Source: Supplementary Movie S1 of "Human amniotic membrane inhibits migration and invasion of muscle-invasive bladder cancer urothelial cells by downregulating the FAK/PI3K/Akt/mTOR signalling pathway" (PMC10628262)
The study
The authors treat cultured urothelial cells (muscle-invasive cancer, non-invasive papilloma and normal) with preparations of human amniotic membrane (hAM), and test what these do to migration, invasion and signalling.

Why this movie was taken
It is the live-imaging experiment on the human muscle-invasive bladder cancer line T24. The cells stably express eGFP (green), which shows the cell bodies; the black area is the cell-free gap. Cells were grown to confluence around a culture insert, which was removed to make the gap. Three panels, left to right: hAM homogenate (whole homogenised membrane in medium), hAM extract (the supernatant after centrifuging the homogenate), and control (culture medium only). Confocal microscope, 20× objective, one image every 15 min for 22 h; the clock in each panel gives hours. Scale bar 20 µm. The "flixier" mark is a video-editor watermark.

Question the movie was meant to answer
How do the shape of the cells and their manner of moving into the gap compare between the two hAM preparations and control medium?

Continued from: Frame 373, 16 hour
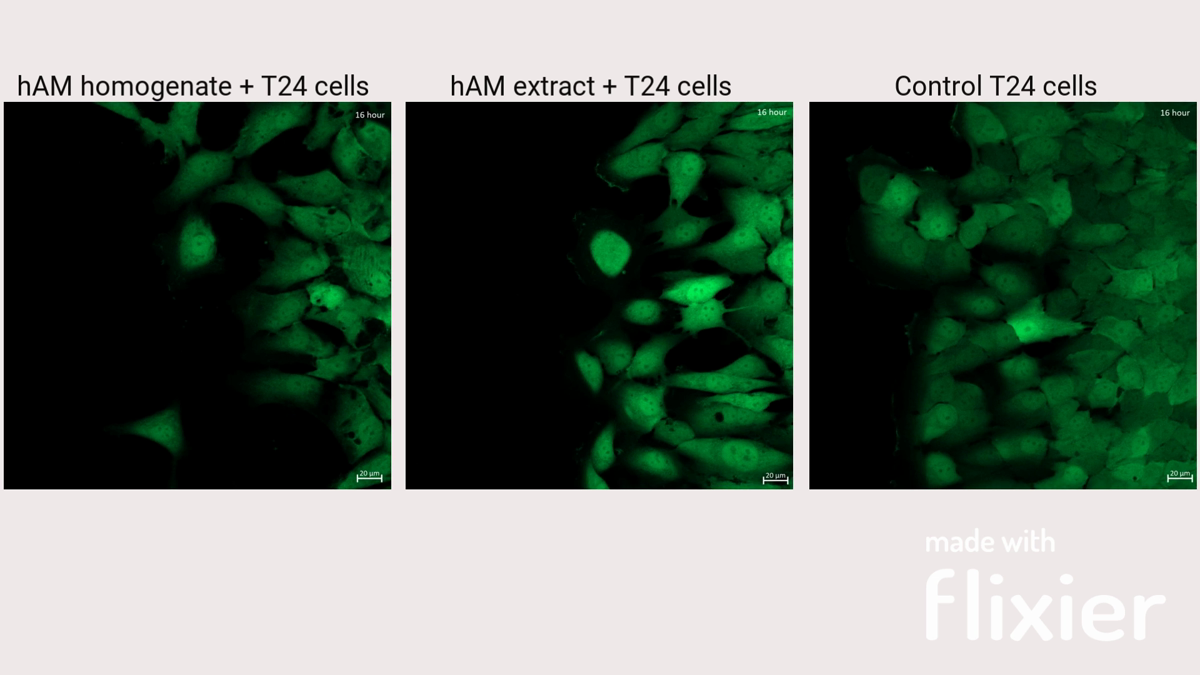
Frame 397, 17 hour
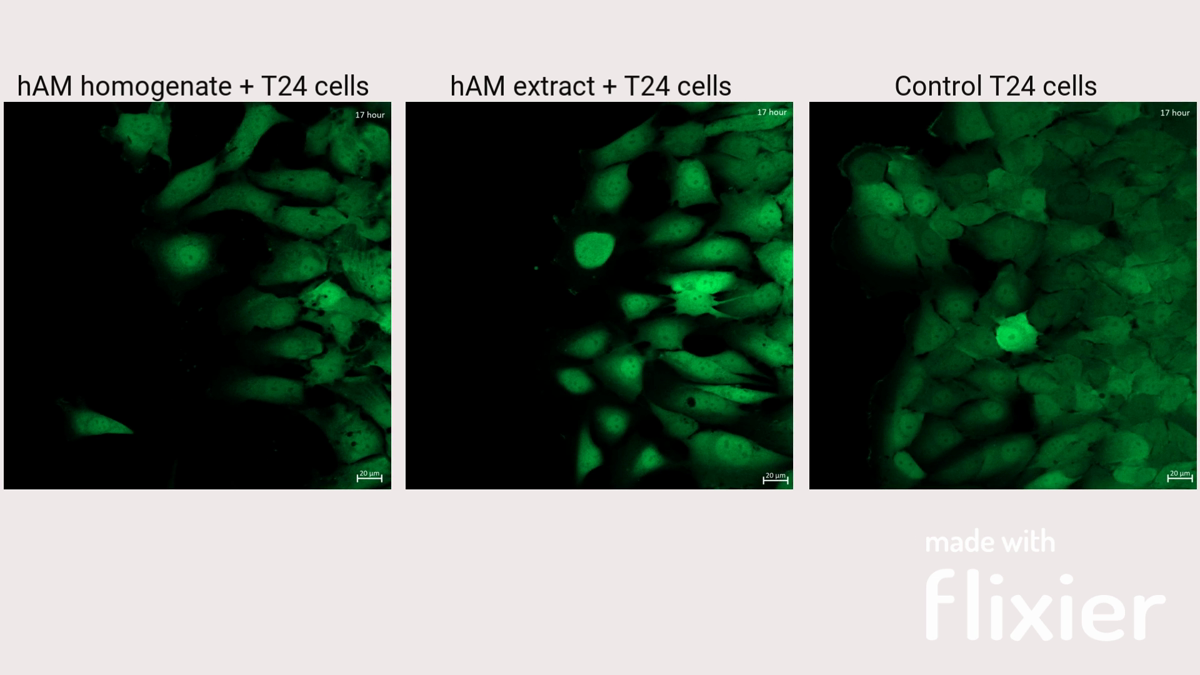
Control cells now bring their bodies up behind the lower-margin lamella seen at 16 hours: several advance about 25-30 µm, consistent with new adhesions supporting traction. The tip gains only about 10-15 µm. The leading file's second cell stretches below the leader; a narrow cleft opens between it and the bright follower behind it and then mostly closes, again suggesting renewable contacts. Clefts also reopen behind the fan, while the bright jagged cell pulls in its pointed rear and becomes compact.

Extract cells break the thin bridge between the two upper cells early, and its owner's tail shortens. The foremost body advances about 10-15 µm and some lower edge cells about 15 µm, but holes persist or widen, so individual movement still does not become sheet movement.

Homogenate's detached cell narrows from a triangle into a long spindle, then shortens, its body advancing about 50 µm into the gap. That revises my "poorly coordinated" reading: traction and rear release lagged behind protrusion but eventually followed it. An upper cell also separates from its neighbours, while the lower margin gains little.

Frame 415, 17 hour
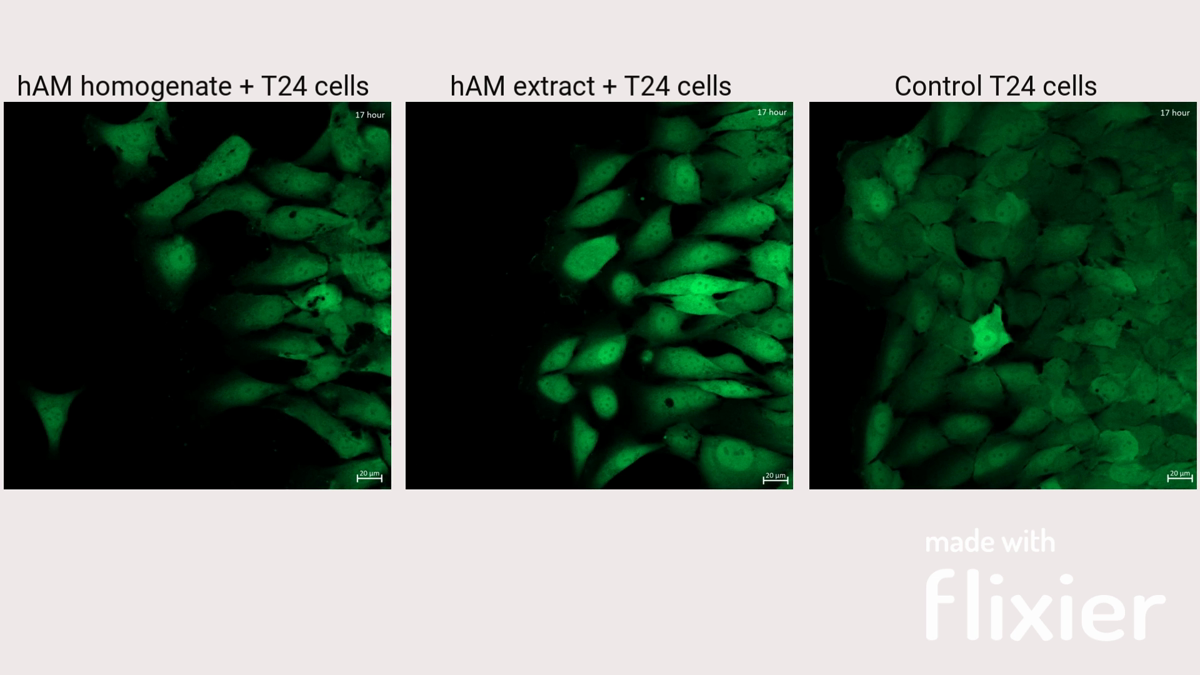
Control cells keep the sheet joined as movement shifts from the fan to its followers. The fan creeps forward about 10 µm or less, while one cell behind it moves up alongside and others largely close the cleft at its base. The bright compact cell spreads into a star and advances about 25 µm. Lower edge cells gain 15-20 µm but some stretch lengthwise along a smooth, inward-curving margin, probably under tension carried between neighbours.

Extract cells even out their front without fusing into a sheet. The foremost cell elongates with little net advance, while upper neighbours and lower edge cells gain about 15-25 µm. The bright overlapping pair narrows into spindles as its thin rear process disappears, consistent with rear release; gaps elsewhere persist or widen.

Homogenate's detached cell moves about 35 µm farther into the gap, briefly becomes four-pointed, then triangular, suggesting its single protrusion gives way to competing ones again. Some lower followers now taper and advance about 20 µm, so that margin's stasis was partly delay.

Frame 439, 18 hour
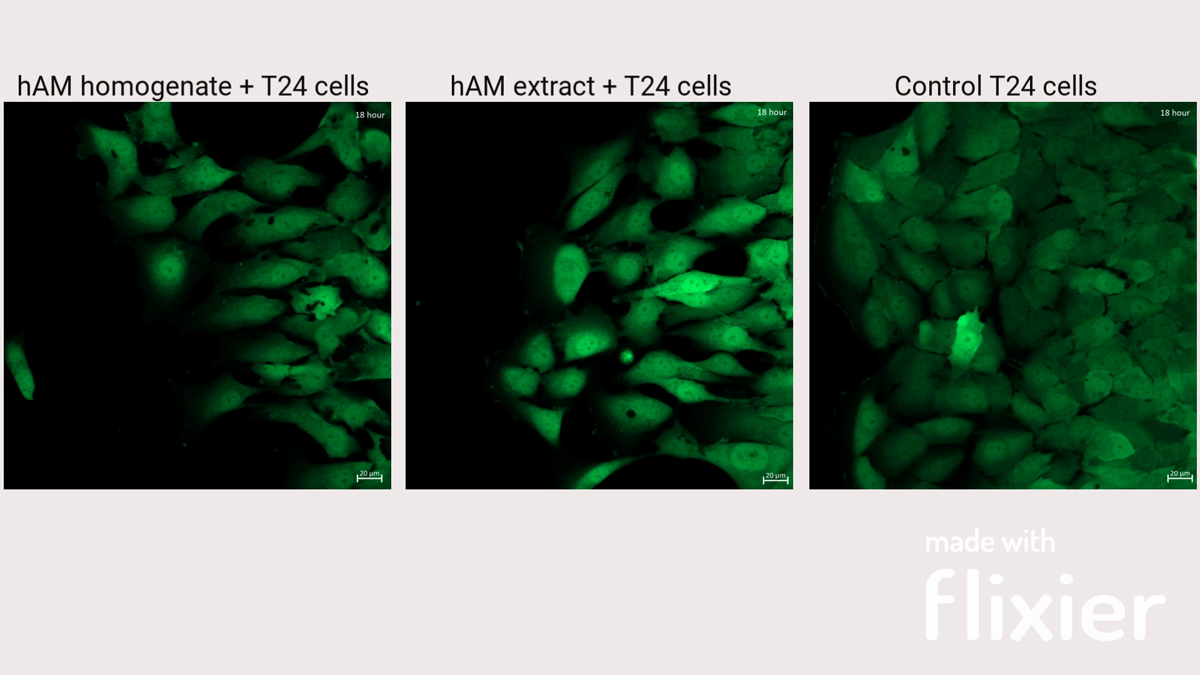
Control cells keep trading forward reach for coverage. The fan gains only about 10-15 µm, while one of its cells flattens lengthwise along the edge and neighbours fill the recess below it. The bright star narrows as it moves about 15 µm forward among its neighbours, so followers still feed the sheet without breaking it.

Extract cells now clearly move in small clusters as well as singly. The lowest edge group advances about 25-30 µm, and two upper spindles slide side by side. Holes still widen behind them. The foremost cell lengthens along the gap, gaining about 15 µm and leaving thin strands toward its follower, probably retraction fibres where adhesions release late. A small dense sphere behind the lower edge brightens and sharpens. It may be the earlier dense body, but that was lost from view between about 14 and 16.5 hours, so clearance of the first body cannot be ruled out.

Homogenate's detached cell again resolves three protrusions into one spindle, then shortens, travelling about 45 µm, mostly along the gap. Upper followers gain about 20-25 µm and close up behind the edge cell, so its separation was temporary.

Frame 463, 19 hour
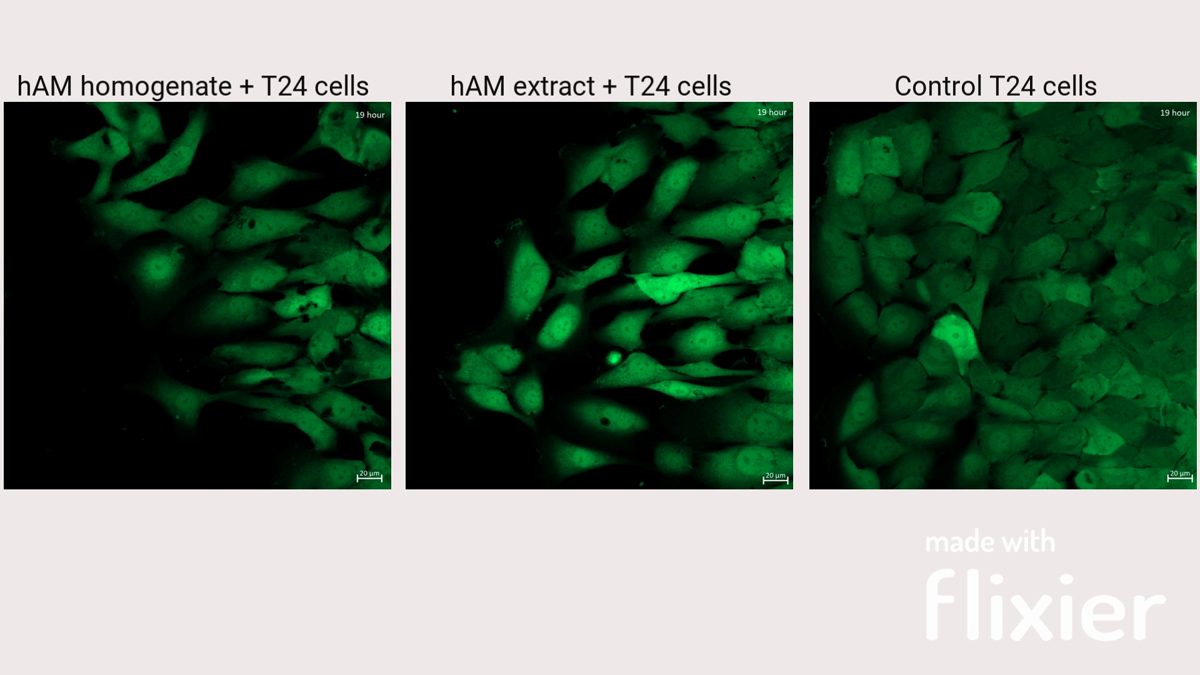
Control cells keep the sheet continuous while rearranging inside it. The fan creeps forward about 10 µm, its leading rim now close to the field limit, and still borders a recess above the lower group. The bright star-shaped cell draws out a pointed rear, then pulls most of it in and rounds up among its neighbours, consistent with late rear release.

Extract cells strengthen their cluster movement. Four cells at the lowest edge pack together and advance about 30 µm, with one trailing a thin tether. The foremost single cell loses the strands to its follower, stretches along the gap and gains about 30-35 µm, roughly twice its previous gain, consistent with faster movement once rear adhesions release. The arched strand at the bottom is lost, and a hole opens beneath the paired spindles as they spread a shared lamella, so cohesion remains local.

Homogenate's detached cell leaves the field, so its later movement cannot be followed. The upper edge cell branches into several processes while its follower elongates. A wide cleft isolates them, so the closing-up I described was brief. A lower cell extends a tapered front about 25-30 µm.

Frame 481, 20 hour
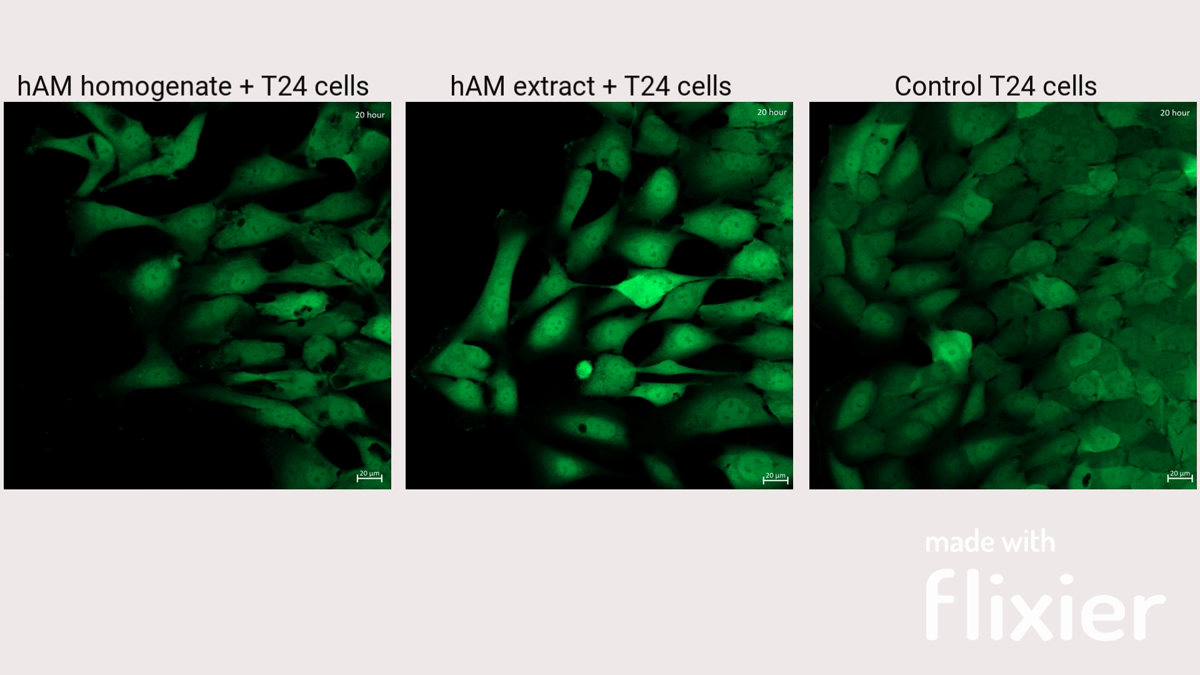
Control cells still cover the gap as a contiguous sheet, but their contacts yield beside the recess, which reaches back to the bright cell. That cell has lost its pointed rear and makes little forward progress. The fan now lies at the field limit, so its advance can no longer be measured.

Extract cells lose cover behind the front: bare area in the rear of their field roughly doubles, from about 9% to 20%, as holes between the followers enlarge. The foremost cell draws into a strap over 100 µm long, with its lower end reaching the leading cluster, probably because adhesions hold both ends under tension. The cluster gains about 20 µm after its rear tether retracts. The bright bipolar cell thickens in the middle, keeping thin processes at both ends. The dense sphere enlarges and moves forward ahead of a broadening neighbour, so steady apoptotic shrinkage does not fit it; a rounded, loosely attached cell is possible, although focal position could alter its size.

In homogenate, the uppermost edge cell extends a process about 20 µm, and two cells below spread forward 15-20 µm, but the rounded cell between them stays put, suggesting uncoordinated traction.

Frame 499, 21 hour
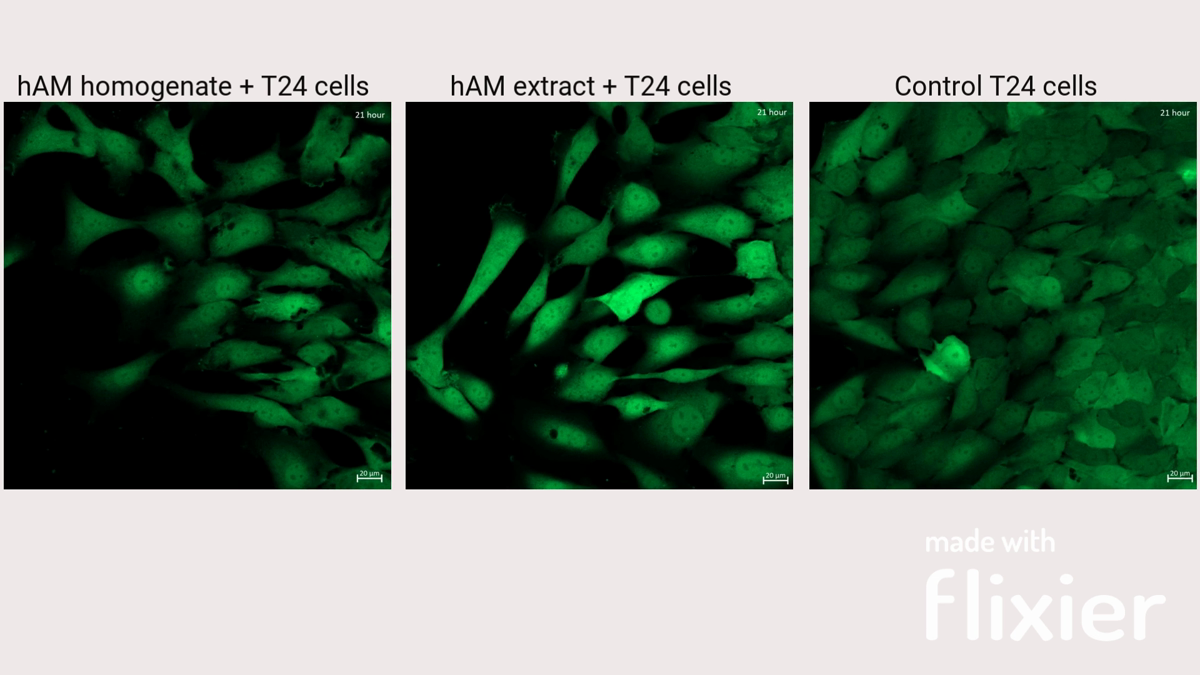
Extract cells now mix single-cell polarisation with cluster movement. The strap-like cell gathers its body toward a broad, ruffled upper end and thins toward the cluster. It is probably shifting its main grip, so tension between two equal anchors no longer describes it well. The bright bipolar cell replaces its thin front process with a broader one but keeps a fine rear tether. Just behind it, an elongated cell pulls in to a smooth sphere, suggesting mitotic entry, though no division is seen. A flat lower cell advances about 35 µm. The dense body turns jagged, then shrinks and dims, so death is possible again, though focal drift could contribute.

Control cells narrow the recess as neighbours stretch across it, so the yielding contacts did not break the sheet. The bright cell barely advances.

In homogenate, the upper cells spread and reconnect, and the triangular edge cell and rounded cell hold position. Only a lower cell tapers further into the gap. Faint signal at the field limit may be the detached cell returning.

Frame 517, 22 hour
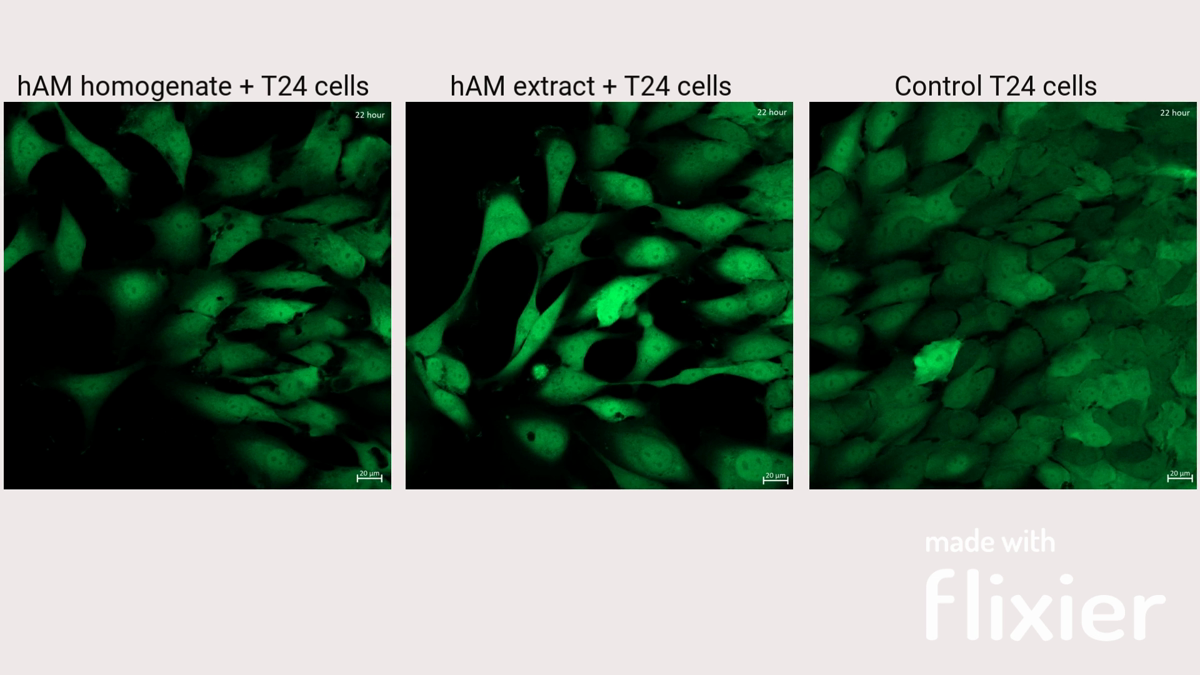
Control cells largely fill the recess, so renewable contacts have let the sheet cover this field without breaking; the bright cell creeps only about 10 µm among its neighbours.

Extract cells advance individually and lose coverage behind. The strap-like cell widens its ruffled upper end into a fan while keeping a thin link to the cluster, supporting a shift of grip. A broad flat cell narrows and releases contacts, enlarging the hole behind it, probably through contractility exceeding adhesion. The bright cell pulls in both processes and becomes compact. The smooth sphere shrinks, and two small rounded bodies end up nearby; division is possible, but fragmentation or overlap is not excluded. The dense body brightens again, so its dimming was not clearance.

In homogenate, the triangular edge cell breaks from its follower, narrows into a spindle and moves about 20 µm. The lower tapered cell becomes three-pointed, again suggesting competing protrusions. A cell re-enters at the field limit, possibly the detached one.

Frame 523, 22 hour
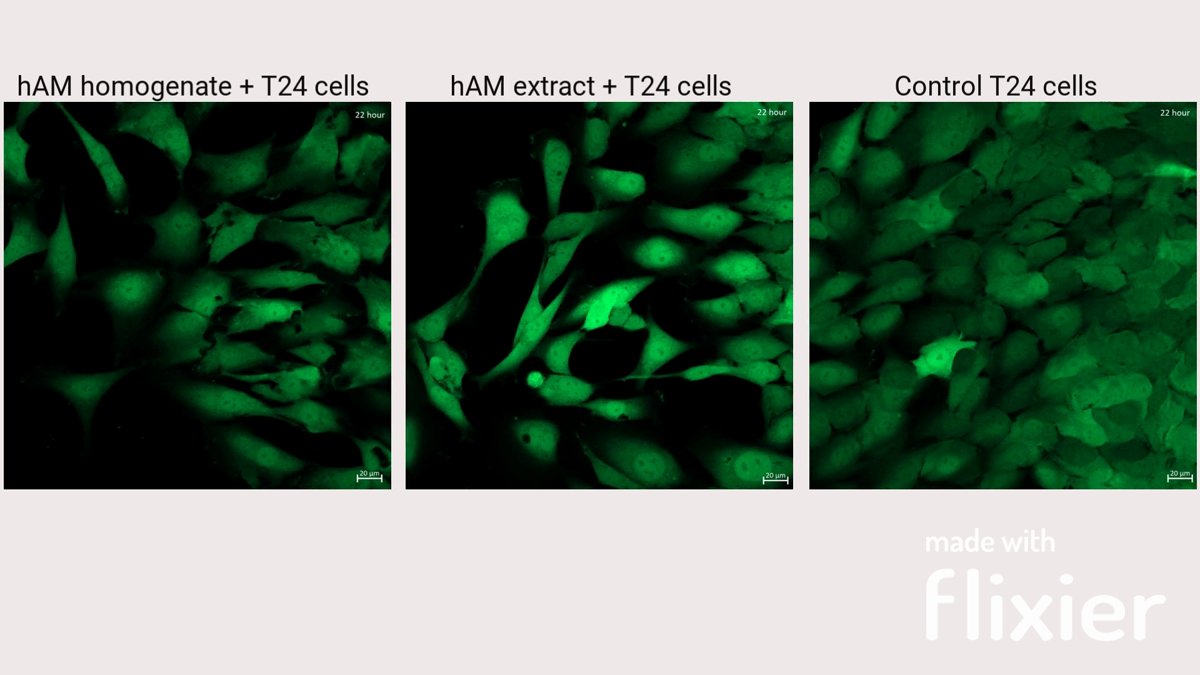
Extract cells probably have completed a division here. The two small bodies by the bright cell now lie side by side, similar in size and intact, and have broadened into angular shapes. This strengthens the division reading over fragmentation, although the split itself was not resolved. The bright cell re-elongates beside them. Contacts keep giving way elsewhere: an upper cell pulls in its tapered rear and loses its neighbour, and the long cell's link to the cluster thins to a thread. The strap-like cell gathers its body but stays tethered. The dense body becomes a smooth, bright sphere, so its identity remains unresolved.

Control cells stay a sheet, though a small hole opens beneath the bright cell as it turns spiky, showing that contacts still yield locally.

In homogenate, two edge cells stretch into long spindles with little net advance, while the rounded and three-pointed cells hold position. Both treated populations therefore end with gaps and individually shaped cells, unlike the nearly continuous control.

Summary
Removing the insert freed one side of T24 cells, which moved in by protruding, pulling and releasing their rear; actin, adhesion and myosin roles are inferred from other work. Control cells were first out as a narrow tongue (3-8 h). Its tip was about 210-220 µm from the starting edge by 10 h, when the lower margin had gained about half that. Followers then filled in, and a broad, linked sheet spread across the field by 19-22 h. Contacts opened and reformed without breaking it, and two cells rounded and cleaved inside it at 14-15 h.

Extract cells kept pace until about 3 h, then lagged, with the foremost about 90-100 µm ahead at 10 h. Their thick bodies moved mostly as ovals and spindles, loosely joined by faint lamellae. From about 18 h small clusters joined them, and the leading cluster reached the field limit by about 21 h, leaving holes behind. One probable division occurred late.

Homogenate cells moved unevenly: upper cells advanced, one spindle entered from beyond the field, and a separate edge cell snapped its tail and detached just after 12 h, while the lower margin stayed nearly still until about 14-17 h. They ended as a loose network of spindle and branched cells.

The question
The movie answers this partly. The qualitative contrast is clear at 10, 16, 19 and 22 h: control cells are mostly broad, closely packed and advance as a connected sheet, whereas both hAM preparations leave more elongated or branched cells, widening gaps and single-cell or small-cluster movement. At the end, the rear 90 µm of the field is about a quarter bare in both treatments and under 1% bare in control. Extract cells develop long spindles and straps; homogenate cells show delayed, uneven advance and changing protrusions. Extract reproducing much of the loosening suggests that soluble or finely suspended material may suffice. Rates are less secure: starting edges differ (0 h), control leaves the field around 19-20 h, and each condition shows one field without visible replicates. Invasion and signalling are not tested.

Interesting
First, some homogenate cells contain several dark, round inclusions (10-19 h). They could be vacuoles or ingested membrane particles. Confidence is low, because isolated inclusions also appear in extract and control. Labelled homogenate with LysoTracker, and counts per cell, would distinguish these.

Second, control keeps dense cover while treated fields thin out; extract even fills in until about 17-19 h before holes reopen. Followers may be supplied faster, divide more, or hold together better in control. Two divisions (and a third probable one) were seen in control, one probable in extract and none clear in homogenate, too few to compare. In other work homogenate reduced T24 attachment and proliferation (PMC8267883). I am confident of the final difference, but not its cause. Nuclear tracking with EdU, mitomycin C and junction staining (N-cadherin, β-catenin) would separate these.

Third, homogenate's detached cell repeatedly switches between one protrusion and several (12-18 h), sometimes travelling along the gap. Polarity may be unstable, or the cell may follow uneven deposited matrix. The switching is clear, but it is one cell, and lost contact alone could explain it. Tracking many isolated cells in all three media, with a Rac biosensor and hAM-coated versus clean substrate, would test this.

